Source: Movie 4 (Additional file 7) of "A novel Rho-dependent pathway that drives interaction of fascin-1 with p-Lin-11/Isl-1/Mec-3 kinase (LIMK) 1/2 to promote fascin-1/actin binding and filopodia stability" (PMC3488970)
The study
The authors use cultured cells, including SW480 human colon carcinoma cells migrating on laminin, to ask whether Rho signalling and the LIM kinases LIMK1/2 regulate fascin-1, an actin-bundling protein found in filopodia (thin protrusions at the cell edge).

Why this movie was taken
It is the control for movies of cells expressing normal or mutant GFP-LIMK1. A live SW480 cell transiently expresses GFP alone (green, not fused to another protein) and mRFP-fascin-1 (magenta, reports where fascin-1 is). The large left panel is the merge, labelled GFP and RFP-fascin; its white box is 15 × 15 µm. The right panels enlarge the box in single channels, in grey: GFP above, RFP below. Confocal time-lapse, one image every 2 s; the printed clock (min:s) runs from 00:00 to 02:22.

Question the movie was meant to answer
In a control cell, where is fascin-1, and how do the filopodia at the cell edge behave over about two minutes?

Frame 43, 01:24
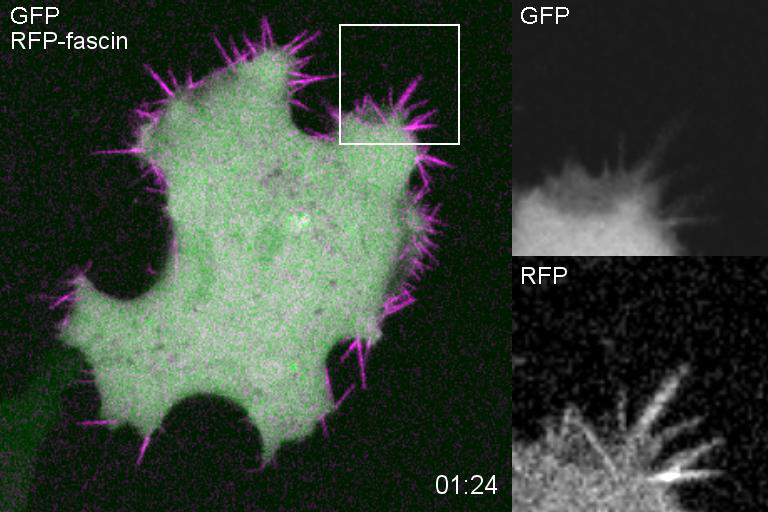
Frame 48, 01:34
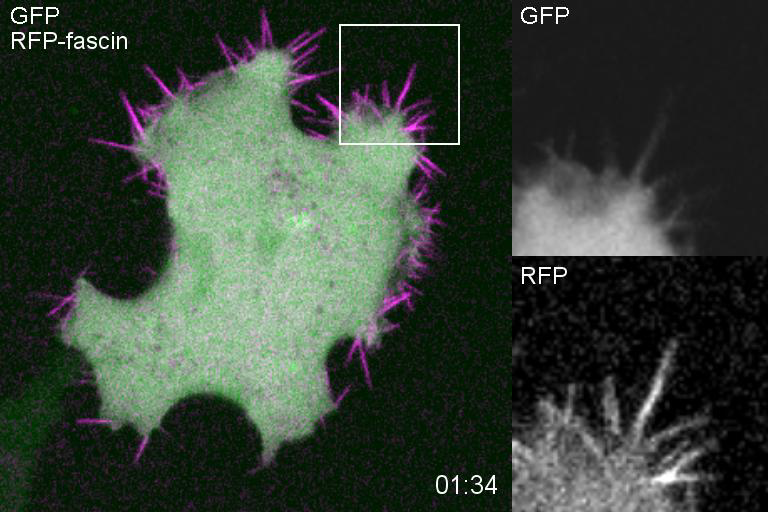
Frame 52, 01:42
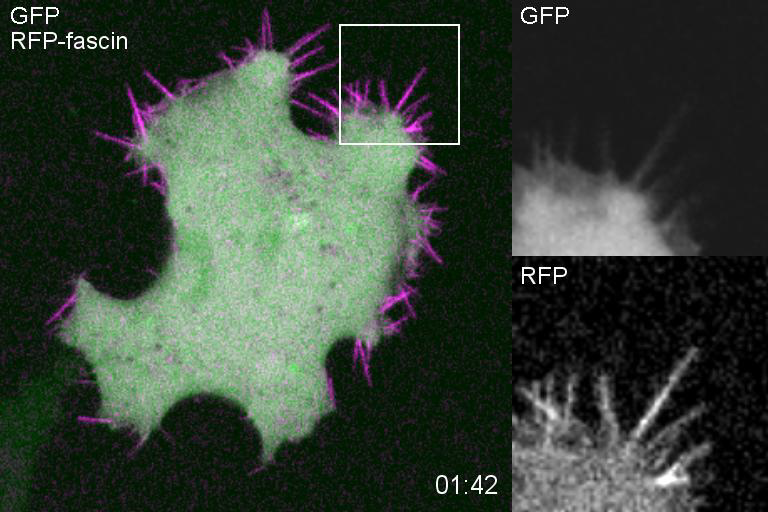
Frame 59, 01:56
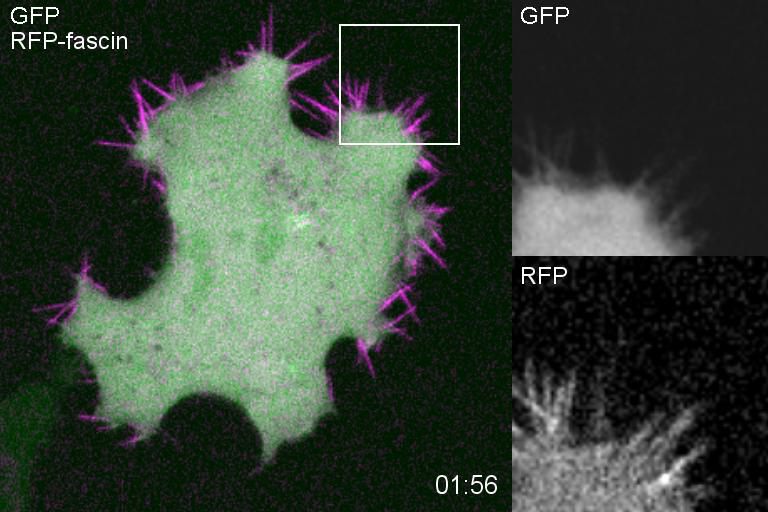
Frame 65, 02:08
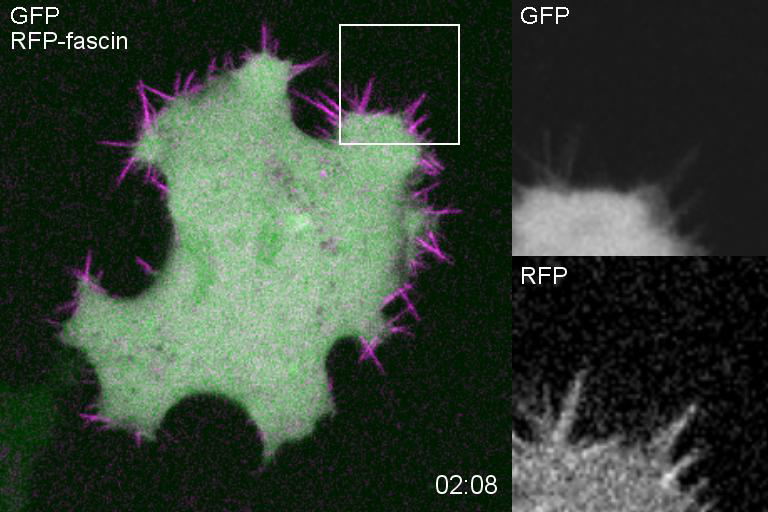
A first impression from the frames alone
A straight, fascin-rich filopodium swings back and forth on a near-fixed base, then vanishes at almost full length. Seen: the filopodium holds about 6-7 µm, swings outward by roughly 10° between 01:40 and 01:42, drifts slightly upright by 01:46, swings outward again by 01:52-01:54, and is absent from both GFP and fascin at 01:56. Just before the first swing its outer third looks dimmer. Other long filopodia in this cell stay visible at 01:56, so a whole-field focus jump is unlikely. Established: ordinary disassembly and retrograde flow are far slower than a loss of about 6 µm in 2 s. Inference: the shaft behaves as a rigid lever on a mobile root and probably lifts out of the plane; stored twist, motor-driven root rotation or loss of a tip attachment could drive it. The background does not explain the motion.

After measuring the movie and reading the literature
A swinging filopodium drops out of the image
A thin spike on one colon cancer cell pivots like a stiff rod for about half a minute and then is missing from the next image; it more likely tilted out of the microscope's narrow focus than fell apart, but a single-plane movie cannot prove this.

What cannot be tested comes first: one confocal plane cannot show where a lost filopodium went, and nothing here perturbs its cause.

The motion is real. Line fits made separately in the fascin and soluble-GFP panels give the same history for this one filopodium: near 50° at 01:12-01:18, upright to about 67° by 01:40, a 9° drop in one 2-s step, back to 60°, then down to 50° by 01:52 (kymograph). Fascin length is 6.9-7.9 µm, and the root stays within about 0.3 µm in the one direction tested. At 01:56 the outer shaft is missing from both channels and a short stub remains.

The loss is shared. A neighbour at about 120° is lost in the same 2 s, while distant long filopodia stay. Image shifts are at most 0.02 µm per frame. Against this, a small drift reverses at this frame and one of four edges is slightly softer from frame 54, so a slight focus change is not excluded.

Fascin unbinding alone cannot explain loss of GFP. Collapse would need 5-7 µm in 2 s with no intermediate. A second filopodium in the movie shows a more likely route: turning 43→75° its visible length grows from 5 to 9 µm, and turning on to 82° it fades from the tip to 4 µm, as a rod tilting through a thin section would. That tip-first fade is seen in 1 of 3 losses examined; the target vanished at once, and the sweep in control movie 2 ended at the cell edge. I put leaving the plane at about 70%.

The cause is open. The dim lamella band shrinks around the loss, but the bright body grows as it does, and their total is flat until then. I lowered lamella movement to 30%, level with root rotation.

The paper shows this filopodium present at 01:40 and gone at 02:00 (Fig. 8A), and plots tip displacement measured in thresholded 2-µm strips. Swinging could enter that measure; this is inference. Sweeps appear in 2 of 2 fascin-labelled cells without LIMK1 and in 0 of 1 with wild-type LIMK1, too few to compare.

Sweeping filopodia are established (PMC8960877), as are lateral filopodia that disappear near the edge (PMC2910478). What is left is one well-measured example in SW480 cells and a shared loss of two neighbours: modest interest, useful mainly as a caution when reading single-plane filopodium lifetimes.

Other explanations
1. Fast collapse or in-place disassembly (about 15%): needs about 5-7 µm lost in one 2-s interval with no shortened intermediate; the fascin drop at frame 58 (line contrast 120→88, GFP 16.7→15.6) is a hint for it, or is noise, defocus or channel timing.
2. Focus or stage artefact (about 10%): shifts are tiny and distant filopodia stay, but the drift reversal at frame 59 and the softer bottom arc mean a small focus change affecting filopodia near the limit of the section is not excluded.
3. Merge with lower neighbours or other (about 5%): would need at least 20° in 2 s.
Together with leaving the plane (70%) these sum to 100%. Causes within 'leaving the plane', none tested: lamella collapse or lifting 30%, root rotation or shaft twist 30% (direction reverses, so a steady one-way twist is not shown), tip release 15% (fits the 9° step; no adhesion marker), undetermined 25%.

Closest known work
Nearest: PMC8960877 (opened by passage): filopodia rotate and sweep about their root, explained by twist in the actin shaft; mean tip speeds on glass 0.23-0.53 deg/s; macrophage sweeping at 1.2 rad/s cited; myosin V loss lowers lateral tip movement. Same: root-centred sweep in cancer-derived cells. Differs: z-stack tracking, no fascin marker in the passages read, no sudden single-plane loss. The one step here is about 4.5 deg/s, above those means, below the cited macrophage value; a single fastest step is not a mean. PMC2910478 (opened by passage): lateral filopodia move along the lamellipodium or toward the cell body and disappear in the transition zone. Left as new: only the SW480, fascin-labelled example and the shared loss of 2 neighbours in one 2-s interval. Not opened, abstract openings only: PMC4167701, PMC5736583, PMC8375126.

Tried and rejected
Large stage jump (shifts at most 0.02 µm per frame). Repeated or spliced frames. Merger with lower neighbours. Tip dimming as forerunner of the swing. Lamella shrinkage as the main cause: lowered after noting that the body area grows as the dim band falls. Rate of sudden losses: 7 candidates in the control and 0 in GFP-LIMK1, but a candidate checked by eye was crossing or sideways filopodia at the edge, the main-panel detector caught the target only after its root moved to the box region, and the zoom detector made 0, 2 and 0 detections in movies 5-7, so no rate is claimed.

